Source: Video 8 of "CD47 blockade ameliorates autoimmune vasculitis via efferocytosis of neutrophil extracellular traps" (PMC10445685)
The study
The authors ask whether CD47, a cell-surface "don't eat me" signal, affects the clearance of dying cells by macrophages (efferocytosis) in autoimmune vasculitis, using patient kidney tissue, human cell cocultures and a mouse model.

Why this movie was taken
It belongs to a set of four (Videos 7-10) on injured endothelium. Human umbilical vein endothelial cells (HUEhT line) carry CMFDA (green); human monocyte-derived macrophages carry the membrane dye PKH26 (red). The set covers nonstimulated HUEhT and HUEhT made necrotic with 500 µM hydrogen peroxide for 4 h, then given no antibody treatment, control antibody or anti-CD47 antibody for 30 min before coculture. The file does not state its condition; by order it is probably necrotic HUEhT without blocking antibody, but this is unsure. Single panel, fluorescence, one image every 7 min from the start of coculture; printed clock 0:00:00 to 1:03:00. No scale bar is visible in the frames shown.

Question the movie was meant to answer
Over the first hour of coculture, do red macrophages take up green endothelial cells, and if so, how many and when?

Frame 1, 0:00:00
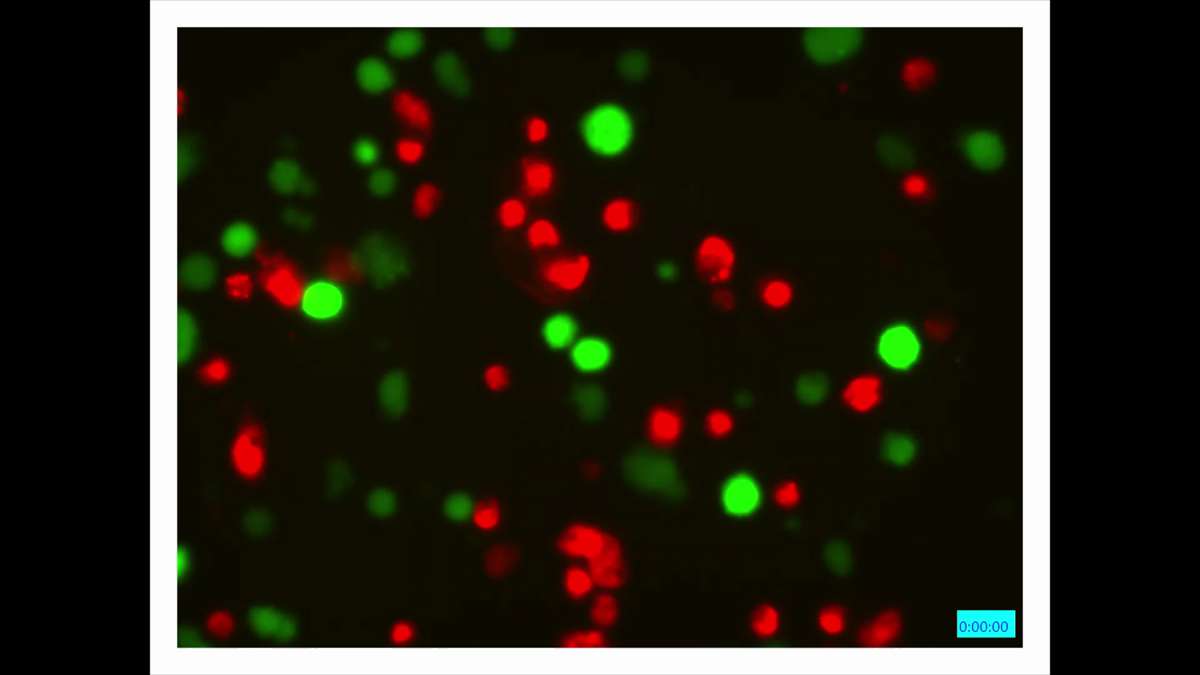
Macrophages and endothelial cells have just been put together, and uptake is not yet evident. Normally a macrophage finds a dying cell through released signals, binds exposed ligands such as phosphatidylserine, and wraps it in an actin-driven cup. CD47 on the target opposes this: it engages SIRPα on the macrophage, which recruits SHP phosphatases and restrains the myosin-based machinery of engulfment (PMC10358856). The set asks whether blocking CD47 releases that brake; here it is probably unblocked, though this is unconfirmed.

The endothelial cells are rounded and scattered rather than joined in a monolayer. Peroxide injury would do this, but so would simple detachment: the three companion movies, one of which should be nonstimulated, show the same loose, round cells, so this look alone does not prove necrosis. A few hold intense CMFDA, while many are dim and some ragged. Because CMFDA is trapped in cytoplasm, the dim cells may have leaked it through ruptured membranes, but uneven loading or focus could also explain them.

Most PKH26-labelled macrophages are compact, probably still settling; one near the centre has a faint, broad skirt of membrane, suggesting it has begun to spread. Another already abuts a bright endothelial cell, which remains round and shows no clear PKH26 rim, so this is contact at most. The brightest targets are larger than many macrophages, so swallowing one whole would demand much extra membrane.

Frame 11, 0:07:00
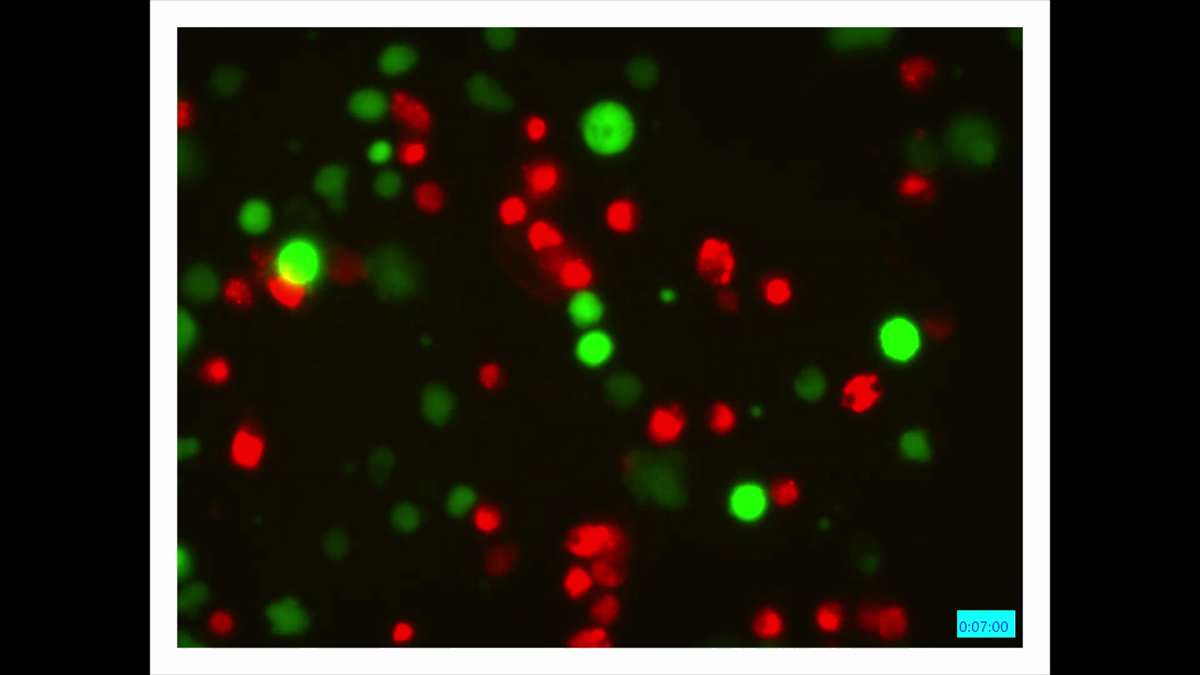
The endothelial cells are still loose, while the macrophages already grip the substrate: many CMFDA-labelled cells have drifted by half to one cell width, yet the PKH26-labelled cells hold their places to within about a tenth of a cell width. This revises the idea that the macrophages were still settling. Passive drift therefore probably produces many of the encounters. One of the bright central pair has newly come up against the skirted macrophage, whose brightest membrane has drawn into a small head at that contact, with a dimmer band trailing back toward its neighbour.

The bright endothelial cell that abutted a macrophage has shifted onto it by about its own width, and the two dyes now overlap along one edge. Its path runs against the drift of several neighbours, so the macrophage may be tethering or pulling it, perhaps starting a phagocytic cup. But the target stays round and mostly uncovered, and a cell lying on top would give the same overlap, so I count no completed uptake.

The largest bright endothelial cell now shows dark patches in its CMFDA, possibly vacuoles or some dye loss, though a focus change could also reveal them.

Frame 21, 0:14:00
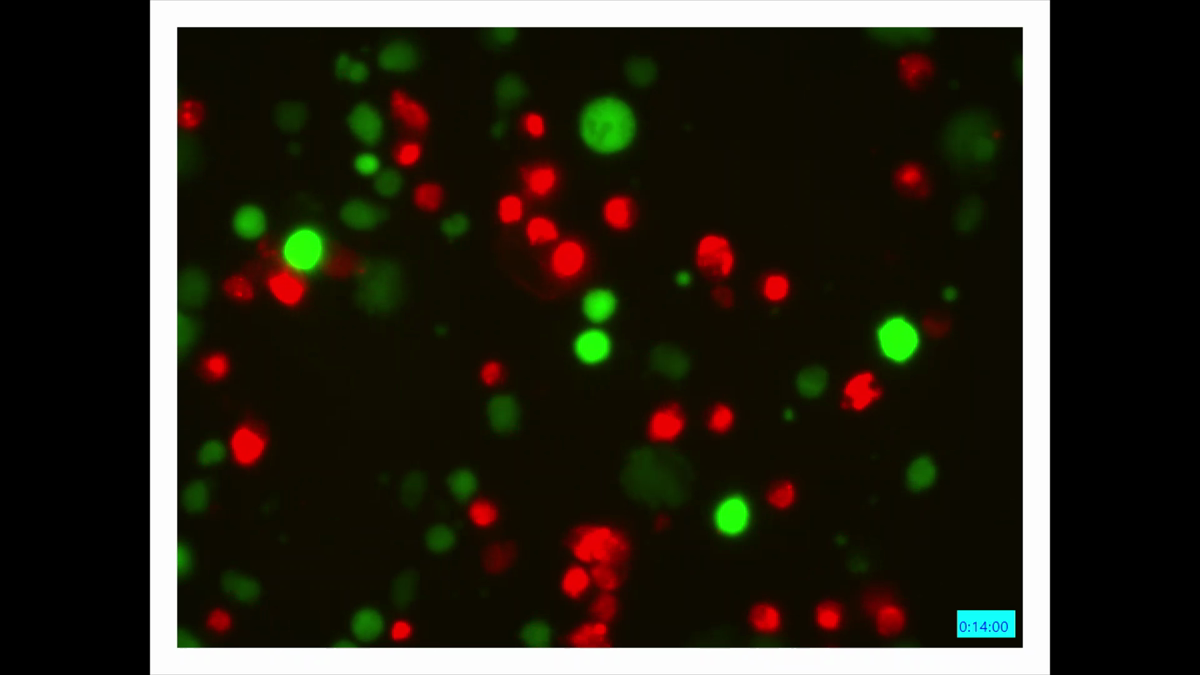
The first contacts are loosening without uptake: the macrophages touch endothelial cells but do not yet hold most of them firmly. The bright endothelial cell that overlapped a macrophage has slid toward its far edge, and the dye overlap has shrunk to a thin rim, no more than at the first touch. This weakens my earlier suggestion of pulling or an early phagocytic cup; the cell was more likely lying partly on top. Another bright cell has moved away from its neighbouring macrophage, and a gap has opened between the central pair and theirs.

That central macrophage has gathered its elongated, brightly PKH26-labelled body into a rounder one, while its faint skirt remains. It may have retracted from the target, so the separation is not purely drift. Weak ligand binding or CD47–SIRPα restraint could both prevent a stable grip, but this movie alone cannot separate them.

Endothelial cells drift as fast as before past anchored macrophages, so new encounters continue: a dim one has just come up to the flank of the elongated left-hand macrophage. The bright targets remain uncovered: still no completed uptake at 14 min.

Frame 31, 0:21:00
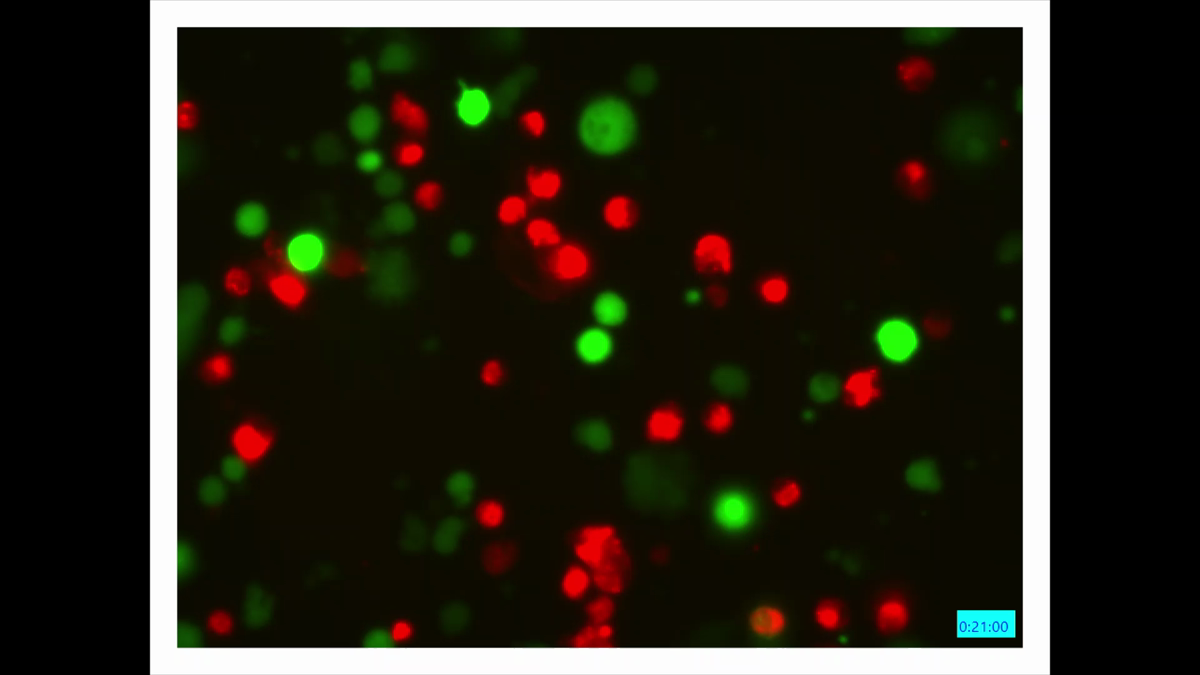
The first real candidate for uptake has appeared: a macrophage near the lower edge that carried only PKH26 signal now has CMFDA signal over almost its whole outline, stronger on one half and spilling slightly past its rim. An engulfed endothelial cell could look like this. However, no cup was seen closing, PKH26 forms no new ring around the cargo, and a dim endothelial cell lay just beside this macrophage 7 min earlier, so one now lying above or below it would look the same. I count it as possible, pending whether the two dyes stay together.

The bright endothelial cell at the left-hand macrophage has kept its place beside it. It may be tethered, or stuck to the substrate on its own, but it is still uncovered. The dim cell at the elongated macrophage has moved along it and stayed in contact, and another has come alongside the lobed macrophage. Meanwhile the endothelial cells' drift has roughly halved, so they are probably settling and contacts may now last longer.

A very bright endothelial cell with a thin tail, perhaps a membrane tether or retraction fibre, has arrived untouched. Another bright cell has blurred, probably by lifting out of focus rather than by being eaten.

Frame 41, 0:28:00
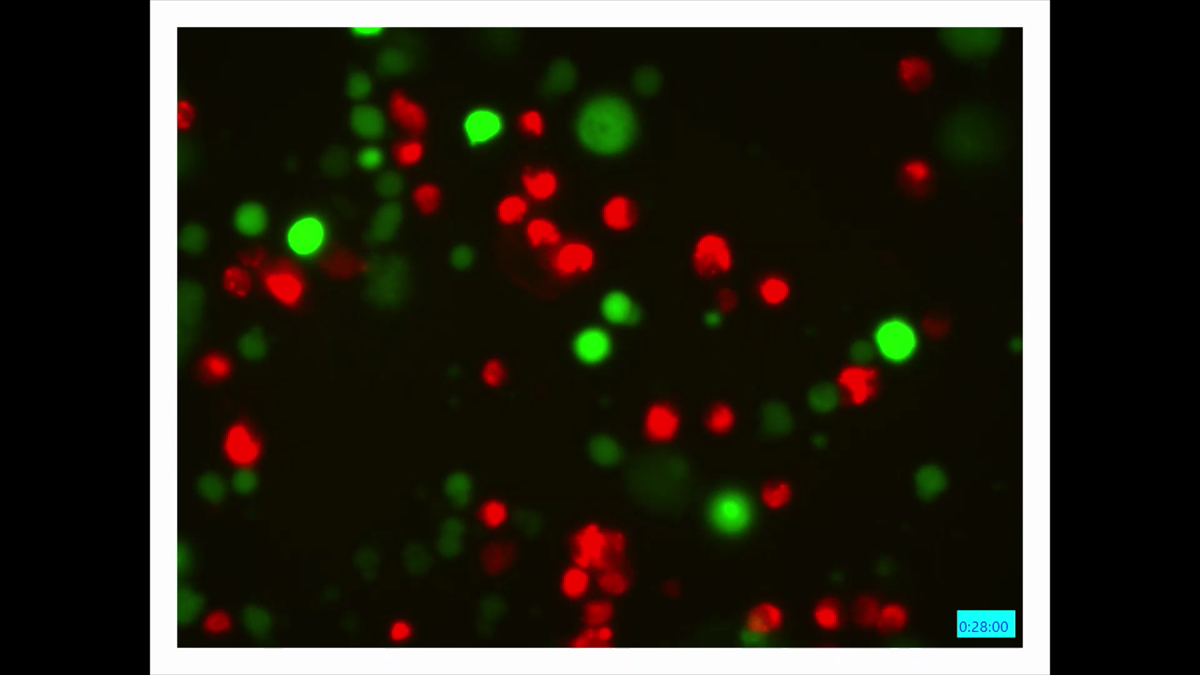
The one possible uptake now looks unlikely: the CMFDA signal that lay over the whole lower-edge macrophage is confined to its lower-left side and protrudes past the PKH26 outline. An engulfed cell should stay inside its phagosome, so an endothelial cell was probably passing over or under the macrophage, still partly overlapping it; I withdraw that candidate.

The bright endothelial cell at the left-hand macrophage has also pulled clear, opening a gap while the macrophage barely moved, so any tether there was weak. The tailed cell has drifted and now carries only a short point on its opposite side, suggesting it tumbled freely or reshaped its tail rather than being held by it.

Other contacts last longer. The dim endothelial cell at the elongated left-hand macrophage has slid along its flank to its lower tip without letting go. At the lobed macrophage, the dim cell already alongside has stayed close, and a second has arrived between it and the large bright target.

The macrophages are not inert: the central one has become notched beside its persistent skirt, and the lower cluster has loosened. They remodel and touch without enclosing targets, which fits poor recognition or CD47–SIRPα restraint; no completed uptake is evident at 28 min.

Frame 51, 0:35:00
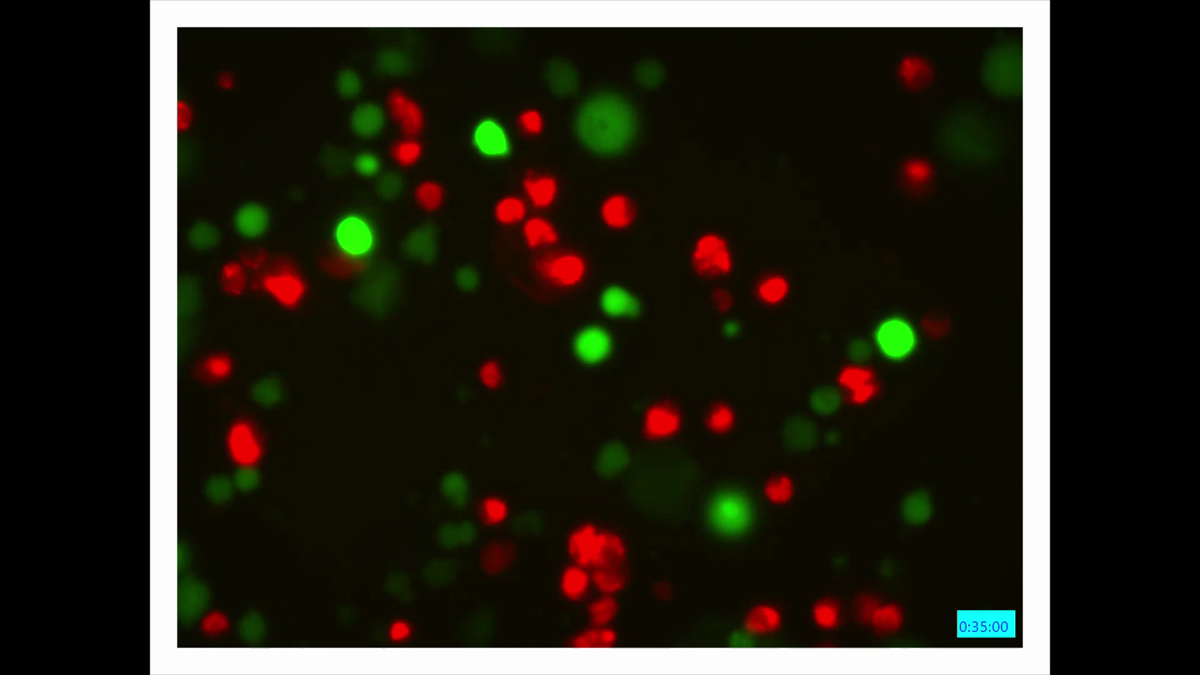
The lower-edge macrophage confirms that it did not eat its neighbour: its overlapping CMFDA signal is gone, and the dim endothelial cell now lies mostly outside it. This supports the earlier withdrawal, since a phagosome would normally keep its cargo for longer.

The bright endothelial cell that escaped the left-hand macrophages has travelled more than its own width and now overlaps a fainter, defocused macrophage. It remains round with no PKH26 rim, so they may only be at different heights. The tailed cell's point has swung round again, consistent with tumbling or reshaping.

The dim cell at the lower tip of the elongated macrophage has hardly moved and keeps its contact. Two dim cells beside the lobed macrophage near the large bright target also barely moved while a nearby one drifted on by most of a cell width. They may be weakly held, or settled on the substrate; none is enclosed. The central macrophage has smoothed its notch and shifted toward its skirt, away from the bright pair, so it is remodelling without pursuing them. At 35 min, no completed uptake is evident; weak recognition or CD47 restraint remain possible.

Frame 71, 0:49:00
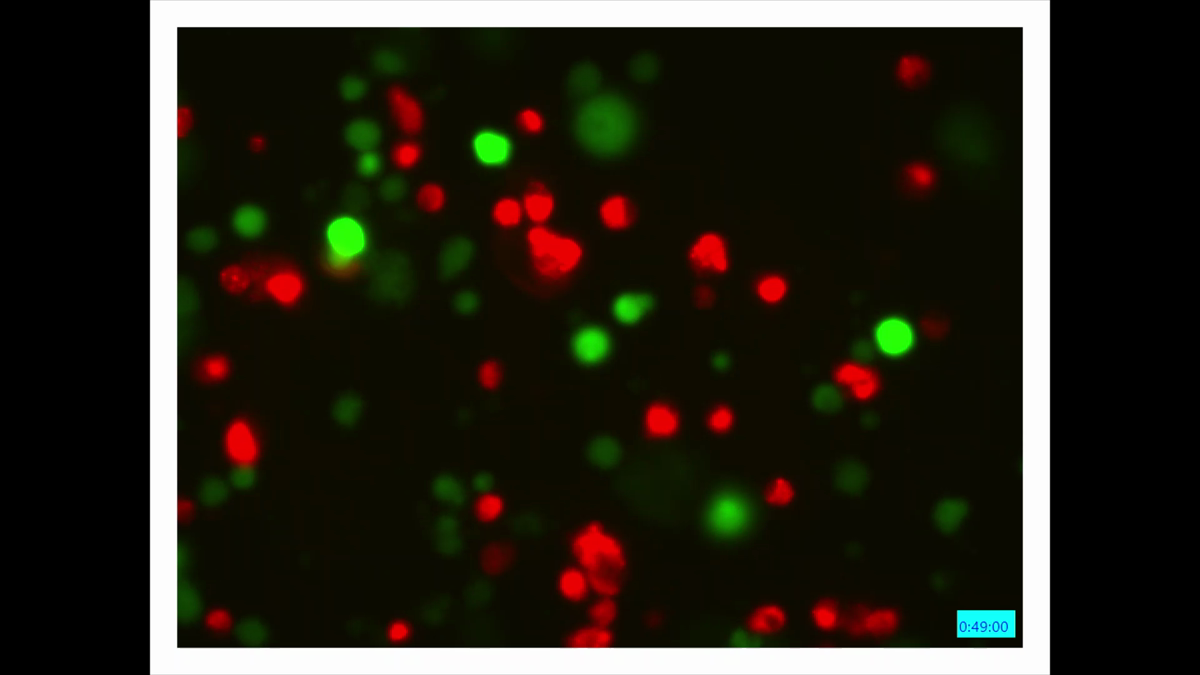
A new candidate for uptake has formed: the bright endothelial cell overlapping the faint, defocused macrophage now has a softer CMFDA lobe reaching onto it, where the two dyes mix. The pair stayed close through 0:42 without this lobe, which appeared by 0:49. The lobe is about twice as bright as the dim cells drifting by, so it probably belongs to the bright cell: it may have blebbed, or the macrophage may be drawing off a piece of it (trogocytosis-like nibbling) or starting a cup. Because the main body remains round and outside, and a bleb above the macrophage would look identical, this is not counted as uptake.

The most lasting contact is elsewhere: the dim cell at the lower tip of the elongated macrophage has kept its place from 0:28 through 0:49, which suggests binding without engulfment, though it may simply have settled there.

The central macrophage has drawn against its upper neighbour, and their PKH26 bodies now look continuous. They are probably adhering, as fusion cannot be shown here. The lobed macrophage still has two dim cells beside it while another nearby drifted away, making weak adhesion, or settling of those cells, more plausible. Neither is enclosed, so there is still no completed uptake.

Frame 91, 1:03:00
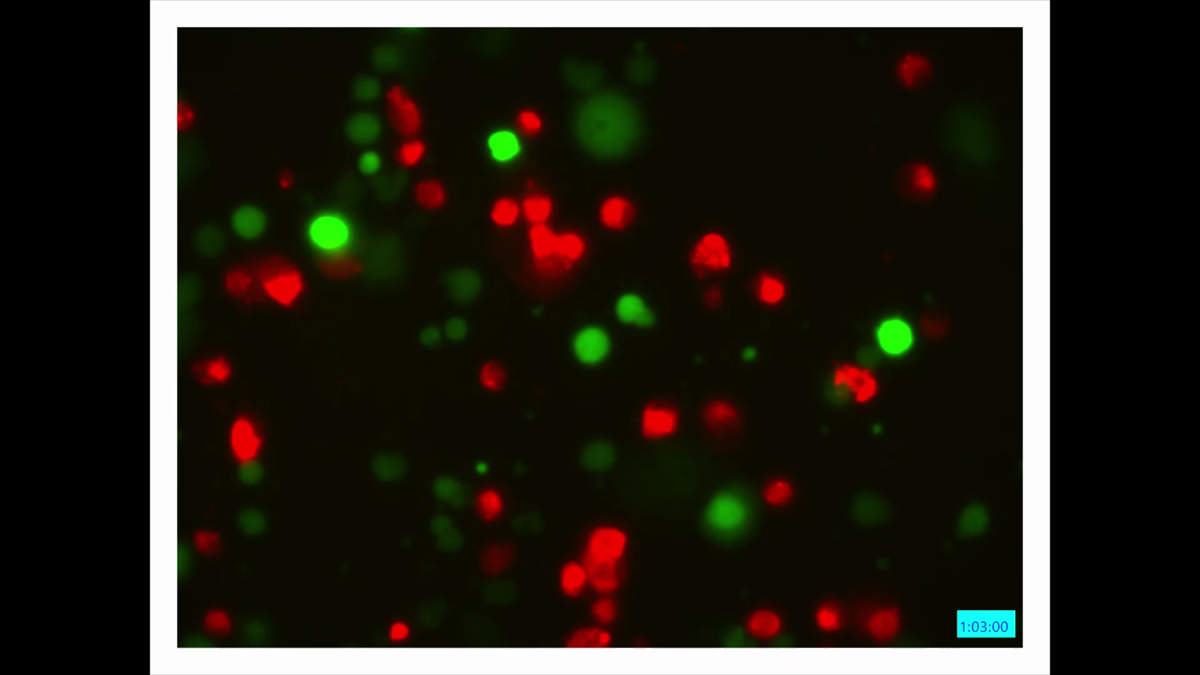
By the end of the hour, the macrophages have touched many endothelial cells without convincingly completing uptake of any. The bright-cell candidate has failed: by 0:56 its CMFDA lobe had slid to one side of the faint macrophage, and by 1:03 it was gone, leaving no distinct CMFDA body in that macrophage. Nibbling or an early cup now looks unlikely; the lobe, brighter than the passing dim cells, was more likely a transient bleb.

The lobed macrophage offers the best open case. The dim endothelial cell that had waited beside it overlapped its edge by 0:56 and more deeply by 1:03, while its visible CMFDA area fell by about a third. The macrophage itself barely moved, and its other dim neighbour shifted toward it from a different side, which simple one-way drift explains poorly; it may be pulling both in. Its PKH26 edge has frayed over the first cell, as an early cup might. Still, part of the target remains outside. The dark hollow in the macrophage's body lies away from that cell and contains no CMFDA, so it is not evidence of cargo.

At the elongated macrophage, the dim cell at its lower tip stays attached while the endothelial cell next to it moves off by nearly two cell widths, strengthening the case for binding. Intact CD47–SIRPα restraint would fit contact without uptake, as would weak ligand display or slow capture; only matched antibody-treated movies can separate these.

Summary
Macrophages clear injured cells by recognising exposed ligands, gripping the target and closing an actin-driven cup around it; CD47 on the target can restrain this through SIRPα. Here many contacts form, a few last, and enclosure is what is missing. PKH26-labelled macrophages stayed anchored throughout, while CMFDA-labelled endothelial cells drifted by a median of nearly half a cell width per 7 min until 0:14, then roughly half as fast, so drift probably produced many early encounters and settling prolonged later ones. The first bright contacts loosened by 0:14. CMFDA lay over the whole lower-edge macrophage at 0:21, was shifting off by 0:28 and lay mostly outside it by 0:35, unlike stable phagosomal cargo. A bright endothelial cell left one macrophage between 0:21 and 0:28 and reached a fainter one by 0:35; a CMFDA lobe over that macrophage at 0:49 had slid aside by 0:56 and was gone by 1:03. Two contacts lasted: a dim cell at the tip of the elongated left-hand macrophage, and one beside the lobed macrophage that was drawn over its edge from 0:56. Macrophages also rounded, notched and frayed, and the central one drew against its neighbour, so their cortex was active.

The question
I counted no convincing completed uptake in the hour. The movie answers partly: the brightest endothelial cells remain visible and unenclosed, and the candidates at 0:21 and 0:49 failed. The lobed macrophage (0:56–1:03) is unresolved and may be an early capture. In other work, mouse macrophages took up peroxide-killed thymocytes, much smaller targets, in assays of 30–60 min (PMC6396166), so an hour need not be too short, but these large cells may be slower. Small or dim cargo could be missed, because these images lack depth information, come every 7 min, and CMFDA under bright PKH26 is nearly invisible. The condition is also unconfirmed: the companion movies show the same rounded, drifting cells and similar brief overlaps, so appearance does not identify it. Low uptake would fit intact CD47 restraint, but equally weak ligand display or slow engulfment; this movie alone cannot show CD47's role. Counts from labelled nonstimulated, control-antibody and anti-CD47 movies are needed.

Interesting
1. The largest bright endothelial cell shows dark patches by 0:07, then broadens by about a quarter and dims through 1:03. From 0:14 its total CMFDA falls by about 40%, while the brightness of dim cells falls by about 20%, so bleaching alone does not explain it. It may be swelling and leaking CMFDA, as a necrotic cell would; low to moderate confidence, because defocus also spreads light. Z-stacks with a membrane-impermeant DNA dye and a no-macrophage control would test this.

2. A dim endothelial cell reaches the elongated left-hand macrophage by 0:14, slides to its lower tip by 0:28 and stays there in every image to 1:03, at least 35 min, while its neighbour moves off by nearly two cell widths after 0:49. Binding may occur without engulfment; high confidence in contact, moderate in adhesion, since it could have stuck to the substrate. Gentle flow would test attachment, and phosphatidylserine labelling with CD47 blockade would test what limits the next step.

3. One of the central bright endothelial pair carries a dimmer lobe from 0:28 to 1:03, swinging around it away from any macrophage. It may be a lasting bleb, which could shed fragments that are easier to eat; moderate confidence in the lobe, low in its origin, since an attached dim cell would look similar. Membrane and nuclear labels with faster confocal imaging would distinguish these.

